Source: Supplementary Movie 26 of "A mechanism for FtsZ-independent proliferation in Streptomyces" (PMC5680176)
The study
Streptomyces grows as branching filaments (hyphae) that extend at their tips. The authors deleted ftsZ, the gene for the central bacterial cell-division protein, and use time-lapse microscopy to study how the mutant responds to mechanical or enzymatic damage.

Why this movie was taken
It belongs to the lysozyme-pulsing experiments on the mutant; lysozyme attacks the peptidoglycan cell wall. Mechanically made fragments of ΔftsZ mycelium were loaded into a CellASIC ONIX microfluidic chamber in TSB medium at about 32 °C. The protocol gives four 20 min pulses, two at 10 µg/ml lysozyme and then two at 100 µg/ml, with lysozyme-free medium between them. The view is a single transmitted-light panel that looks like phase contrast, with no fluorescent marker; intact hyphae look dark. Sister movies have a frame every 5 min, which is probable here too. No clock or scale bar is visible in the two frames checked, and the pulse times are not given. The individual description of this movie was not available; genotype and treatment are inferred from the text and movie order.

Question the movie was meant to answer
How does mycelium lacking ftsZ respond to pulses of lysozyme, and is the response the same in all parts of it?

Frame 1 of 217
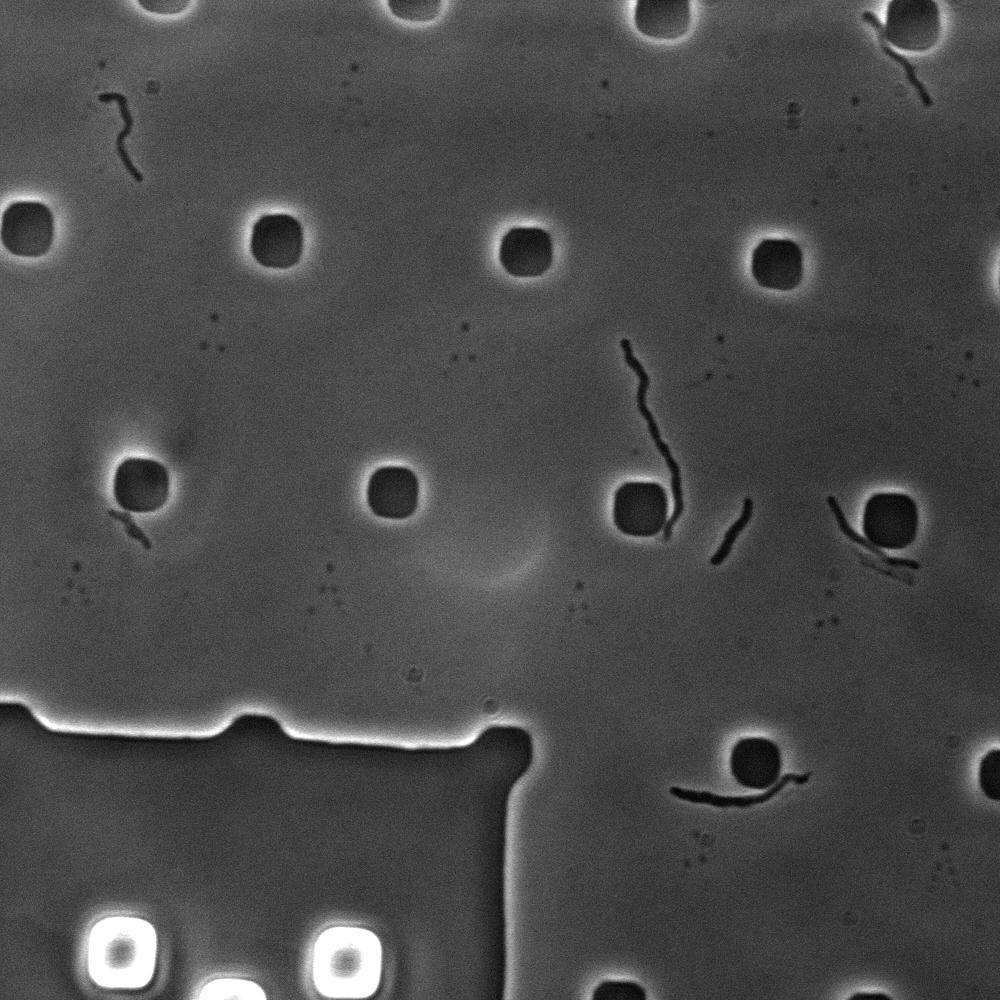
The system is a set of short hyphal fragments of *Streptomyces venezuelae* lacking FtsZ. A *Streptomyces* hypha is a turgid tube of cytoplasm holding many chromosomes. It grows by adding peptidoglycan at its tips, where DivIVA-based complexes recruit wall synthesis, and it branches when a new tip is set up in the side wall. FtsZ normally directs the cross-walls that divide the tube into compartments. Without it, a hypha can still extend but makes no such walls. In other work, membrane-only partitions still form in hyphae lacking FtsZ, and in *S. coelicolor* some cross-membranes block protein exchange (PMC4909990). A local breach might therefore drain a long stretch of cytoplasm, or only the part between two seals. Lysozyme cuts the peptidoglycan glycan strands, so the pulses will test whether hyphae burst, survive or regrow, and whether older walls and growing tips differ in sensitivity.

At the start, about half a dozen fragments lie separately among the chamber pillars, mostly unbranched. Most are evenly phase-dark along their length, so they have kept or regained dense cytoplasm after shearing. Not all are equal: a small fragment beside the left-hand pillar is paler and irregular, and a faint strand lies alongside one dark hypha on the right. These are probably partly emptied or dead remnants of fragmentation. One frame cannot show which fragments are growing, and nothing here indicates lysozyme damage yet.

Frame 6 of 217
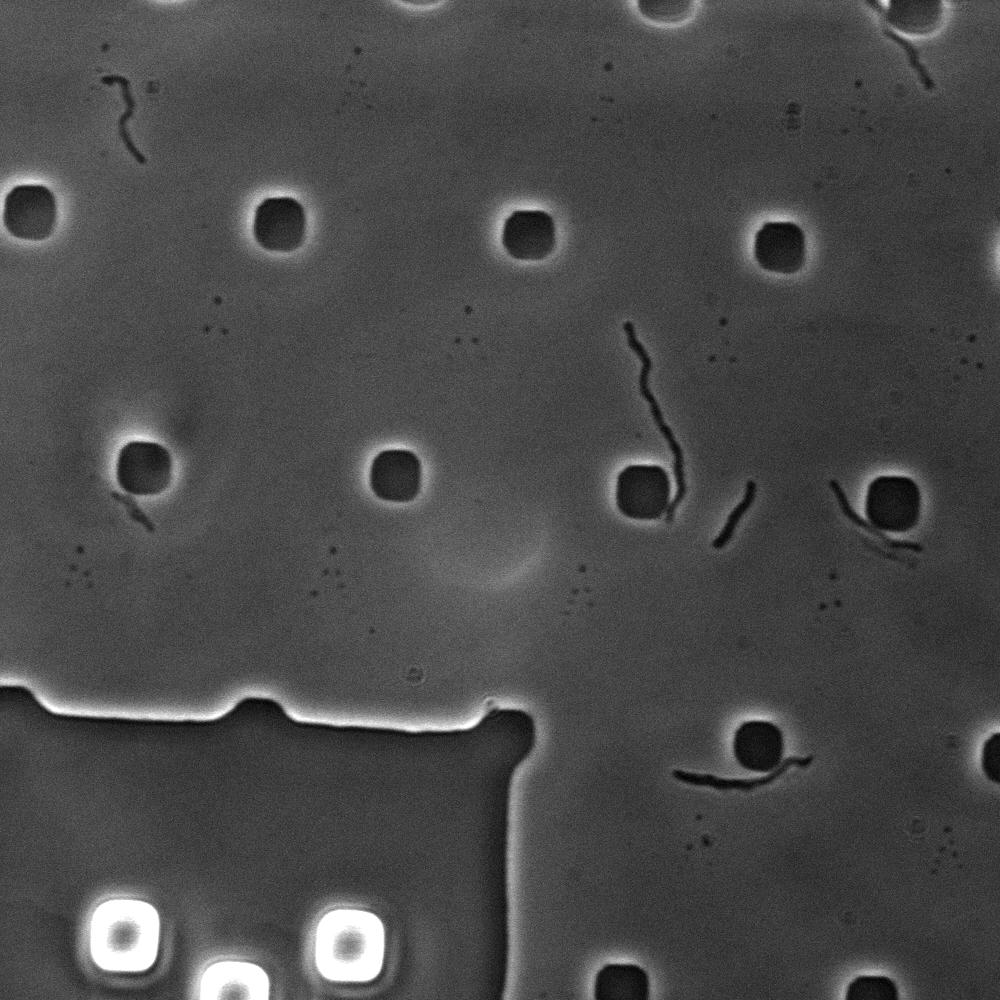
The fragments are holding steady: none measurably lengthens, branches or empties over these five intervals (about 25 min if frames are 5 min apart). Each hypha keeps its length and bends relative to its neighbouring pillar; the whole field shifts together, so the displacement is not growth or gliding. The dense fragments stay phase-dark along their length, so their envelopes still retain cytoplasm, and there is no sign of lysis.

The lack of extension probably reflects a lag after shearing. A piece cut from the middle of a hypha may have lost its DivIVA-marked tip and would need to set up a new growth site, and the cells are also adjusting to fresh medium and temperature. Damage too severe to recover from would look the same so far. The paler piece by the left-hand pillar and the faint strand on the right are also unchanged, which fits inert, partly emptied remnants. Whether lysozyme has arrived cannot be told from this interval.

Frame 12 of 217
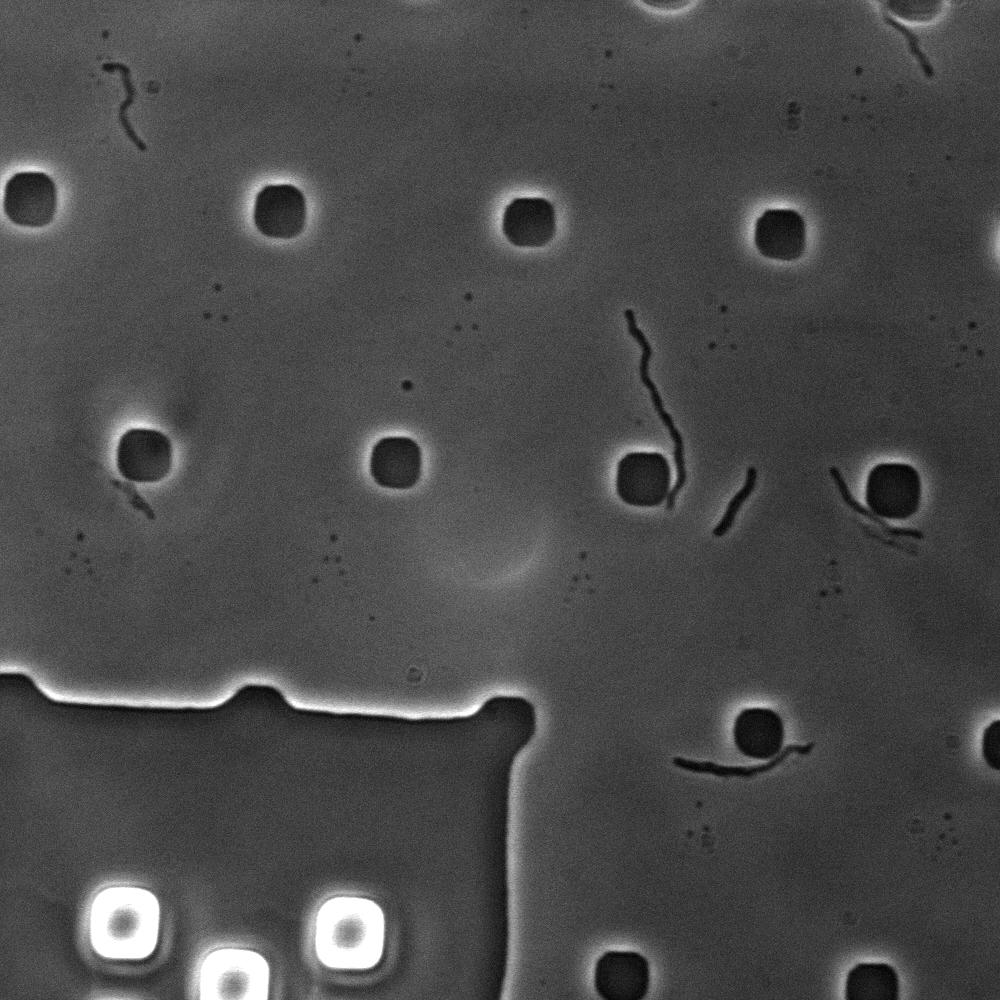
The fragments remain dormant or arrested: no hypha has measurably lengthened, branched or swollen, and the dense ones are still phase-dark. Matched to its neighbouring pillar, each fragment keeps the same end positions and bends, including the short isolated rod, where even slight tip extension should show.

The pause now spans eleven intervals, about 55 min if frames are 5 min apart. In other work, active *Streptomyces* tips typically advance several micrometres per hour, roughly several hyphal widths, so simple slow tip growth is becoming less likely. The fragments probably still lack working polar growth sites, because shearing removed tips or disturbed turgor and metabolism; ΔftsZ mycelium may also recover slowly. Retained density shows that contents have not leaked out, but does not prove viability. The pale remnants are also unchanged. Without lysis or bulging, there is still no evidence of a lysozyme effect.

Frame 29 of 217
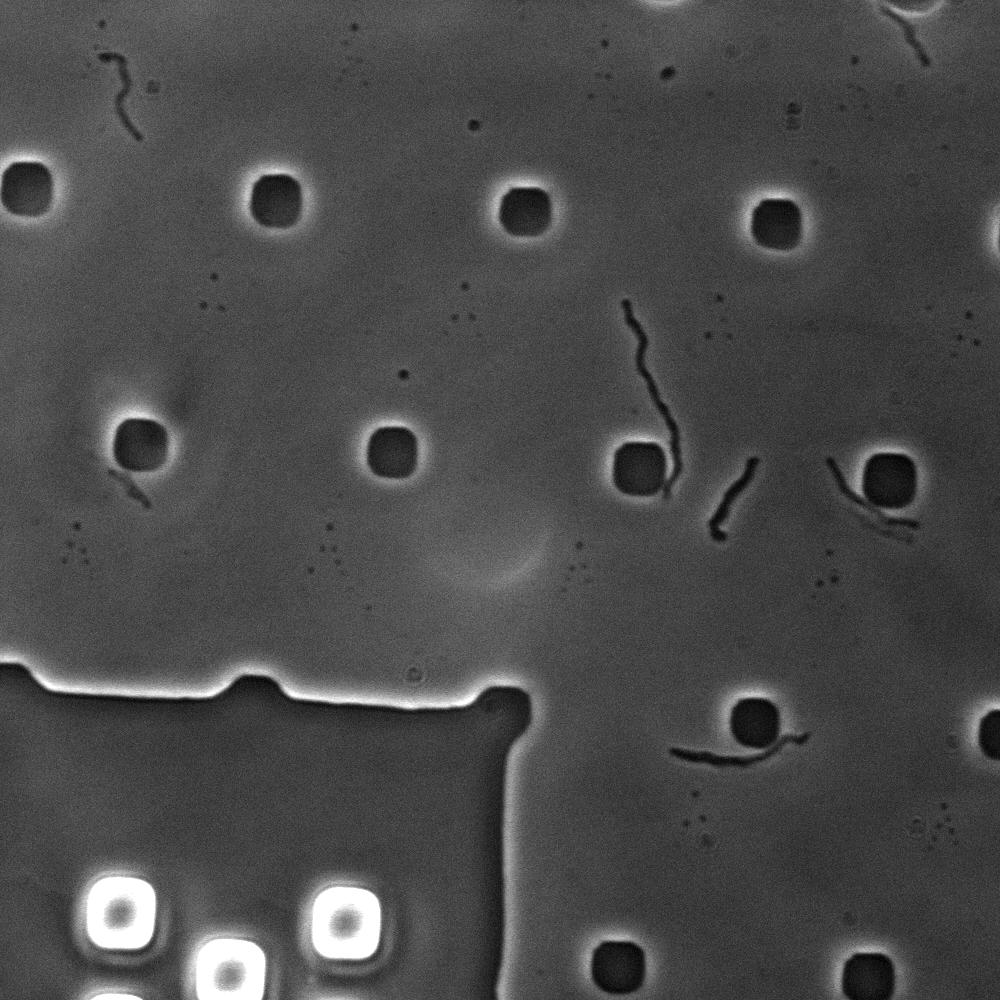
The short isolated rod has resumed growth, so its lag was recoverable. Relative to the neighbouring pillar, its lower end now carries a dark, hooked outgrowth about one to two hyphal widths long, and its upper end has also advanced slightly. It looked unchanged at first; the hook became clear only late in the interval, within roughly the last half hour at 5 min per frame.

The sharp turn suggests that wall synthesis restarted off the old axis, probably where DivIVA assembled a new growth site near the damaged end, rather than an old tip simply continuing. The outgrowth is as phase-dark as the parent rod, which fits controlled tip extension under turgor rather than leakage or a pale bulge.

The other hyphae keep their end positions and density, so recovery is uneven. They may be slower or too damaged. Two small dark bodies have arrived near the top and stayed; their identity is unclear. Lysozyme damage is still not evident.

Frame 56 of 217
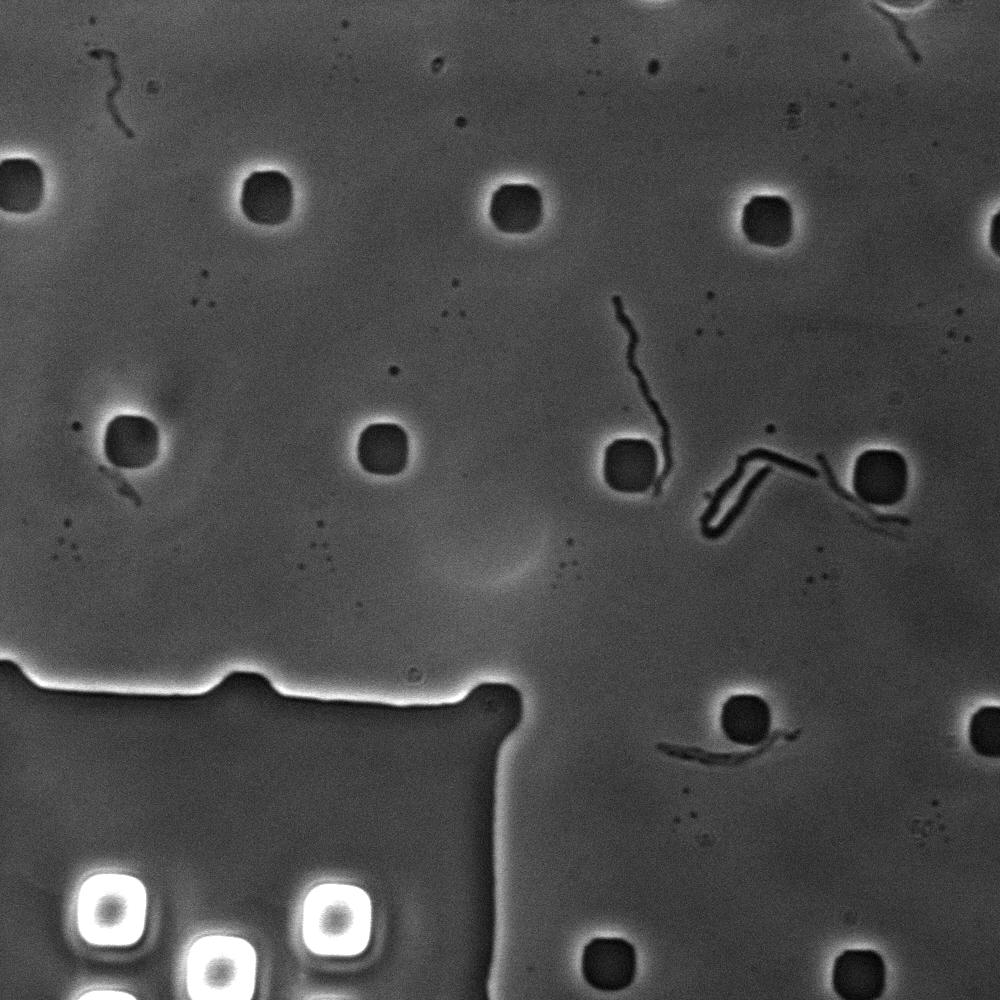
The recovered rod is now in sustained outgrowth from both ends, roughly tripling its total length. The lower hook has grown back alongside the parent, and the upper end has turned and reached the neighbouring hypha. Each arm adds about seven to nine hyphal widths in 27 intervals (about 2¼ h at 5 min per frame), mostly in the second half. This probably reflects established polar wall synthesis fed by reviving metabolism. The new arms are straight and phase-dark, and a tiny bump on the parent's side may be an incipient branch.

Other fragments are failing. The hypha under the lower pillar was dense, but turns pale and granular partway through, without bulging or shortening; the upper-left one also fades. Their envelopes have probably become leaky, leaving the wall as a shell. That favours lethal shear damage over slow recovery, but a lysozyme pulse could contribute. If a pulse has occurred, the growing rod has withstood it without visible lysis.

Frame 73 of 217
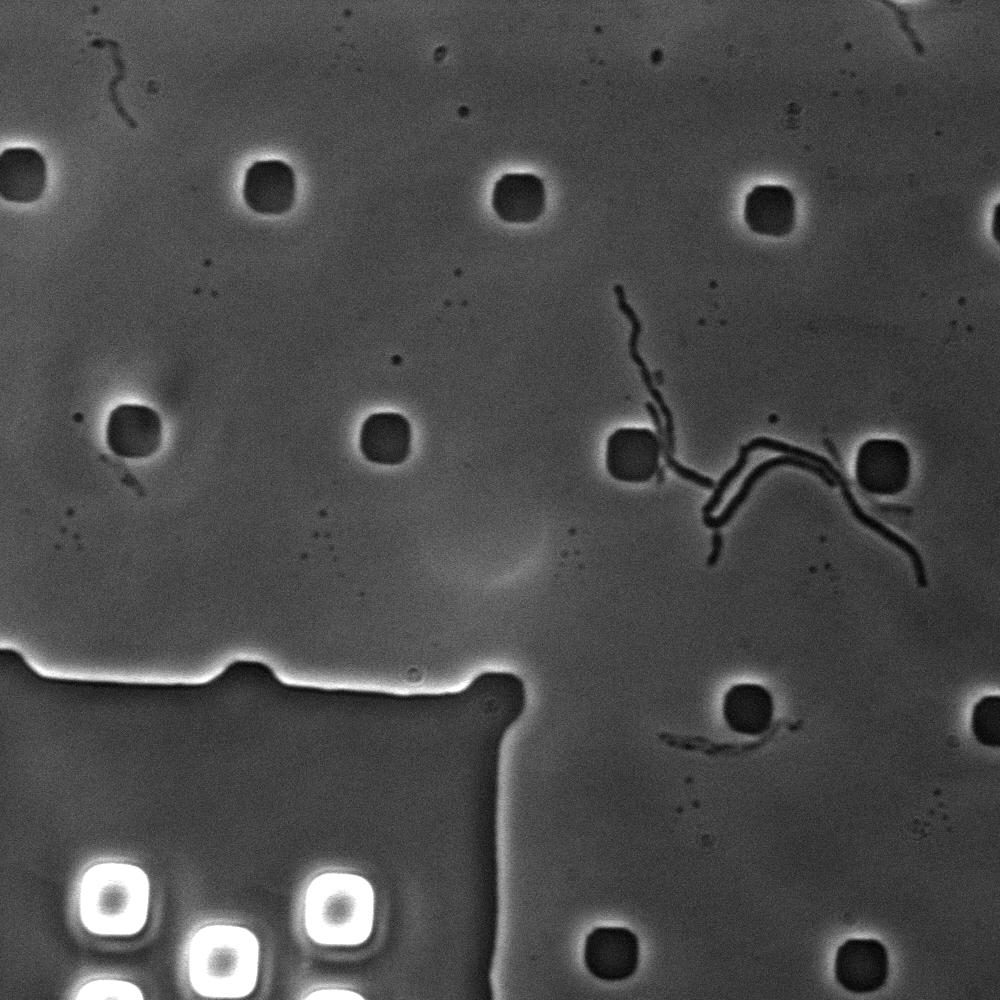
The surviving rod is becoming a branched young mycelium. The bump on its side was an incipient branch: it extends to the long hypha by the central pillar, then appears to turn up between pillar and hypha. Later a second branch emerges near the hook and points away from the parent. Each probably began where DivIVA set up wall synthesis in the side wall, and neither requires FtsZ.

The older arms keep extending. The leading arm passes the right-hand pillar, adding roughly 13 to 15 hyphal widths in 17 intervals (about 85 min if 5 min apart), clearly faster than before. More cytoplasm is probably supplying its tip with wall precursors. The other arm bends alongside it.

The fragment beside the right-hand pillar has paled, and the lower hypha is more granular, consistent with lost contents. The long hypha stays dense but does not measurably lengthen. The growing hyphae show no swelling or lysis, so there is still no clear lysozyme effect on them.

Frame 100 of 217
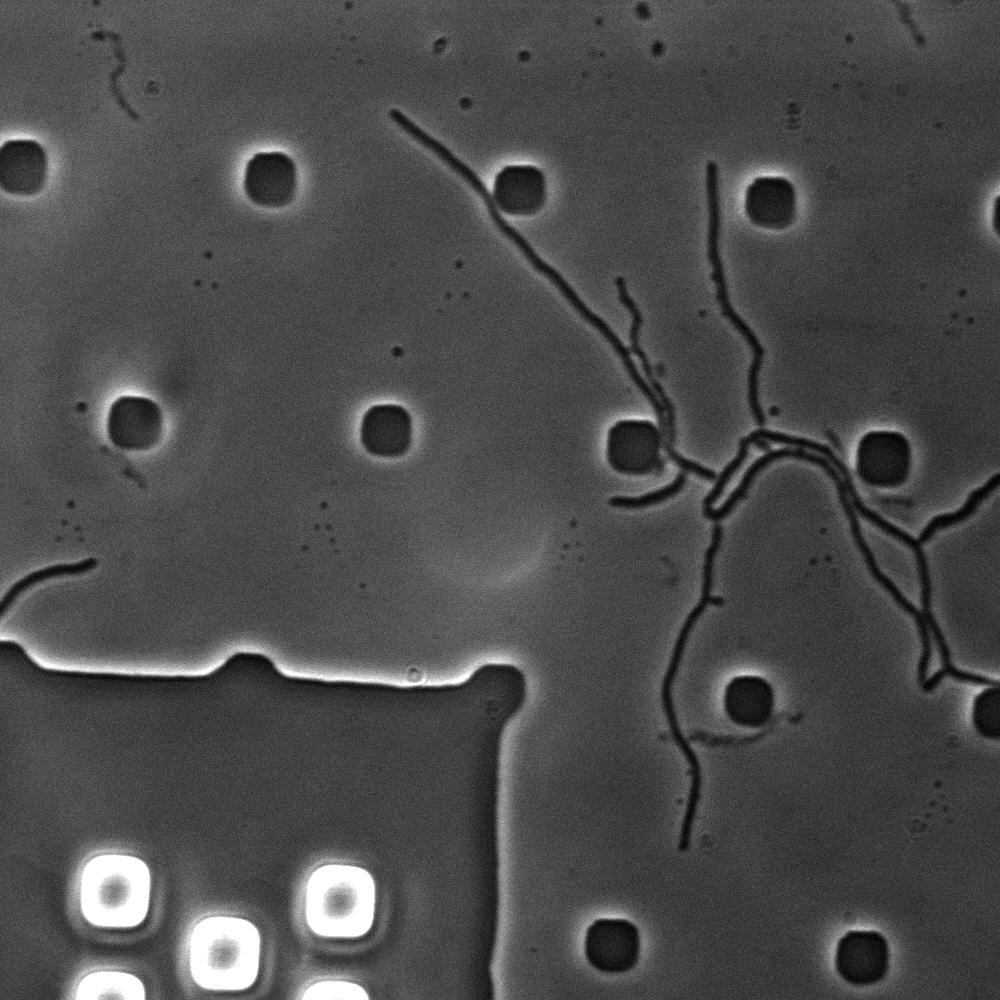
The surviving rod has become a rapidly expanding mycelium with several active tips, still without FtsZ. The branch beside the central pillar adds about 38 hyphal widths in 27 intervals (about 2¼ h if 5 min apart), passing the pillar above, while the branch from the hook adds about 30. A new branch appears on the arch by frame 87 and is already nearly as long. Others follow on the leading arm's bend, near the central pillar and, as a short spur, on the hook branch. Many tips advancing together suggests that a growing biosynthetic mass now supplies several DivIVA-directed growth sites.

The old hypha by the central pillar turns paler and granular while the adjoining outgrowth stays dark. This supports tracing that outgrowth to the rod, and suggests the old fragment is losing cytoplasm. The other remnants stay pale. A separate dense hypha enters from the left, so other mycelium is also thriving. No growing tip visibly bulges or empties, so lysozyme still has no clear effect on them.

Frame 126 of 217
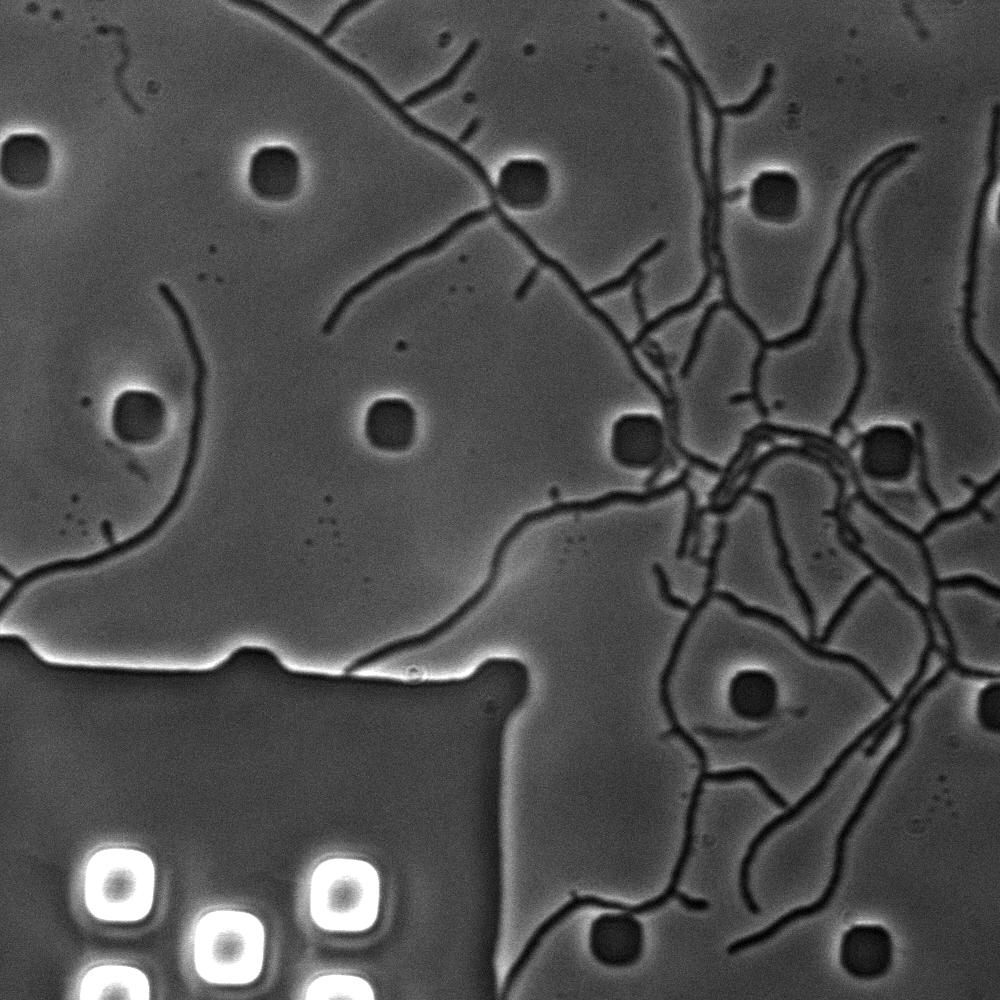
The surviving mycelium has moved from extending a few main axes to filling in between them. Branches repeatedly break out of side walls behind the leading tips, at least tripling the number of tips. Along the axis passing the upper pillar, a branch near the pillar appears first and others follow farther out, as if new growth sites, probably seeded by DivIVA left behind advancing tips, mature with wall age. All of this proceeds without FtsZ.

Obstacles redirect tips without stopping them: the long lower branch meets a pillar, curves along it and continues to the chamber wall, while the branch from the central pillar adds about 30 hyphal widths.

The separate hypha entering from the left behaves differently. Its tip advances at about 1.6 hyphal widths per frame right up to frame 120, then halts within about one interval, and its young side spur stops with it. It stays dark, without bulging or visible emptying. So sudden a stop, shared by tip and spur, is not gradual starvation. It suggests something transmitted through their common cytoplasm, such as a pressure drop from an unseen upstream injury. Lysozyme could have made that injury, but neighbouring tips keep growing, so the response is not uniform across the field.

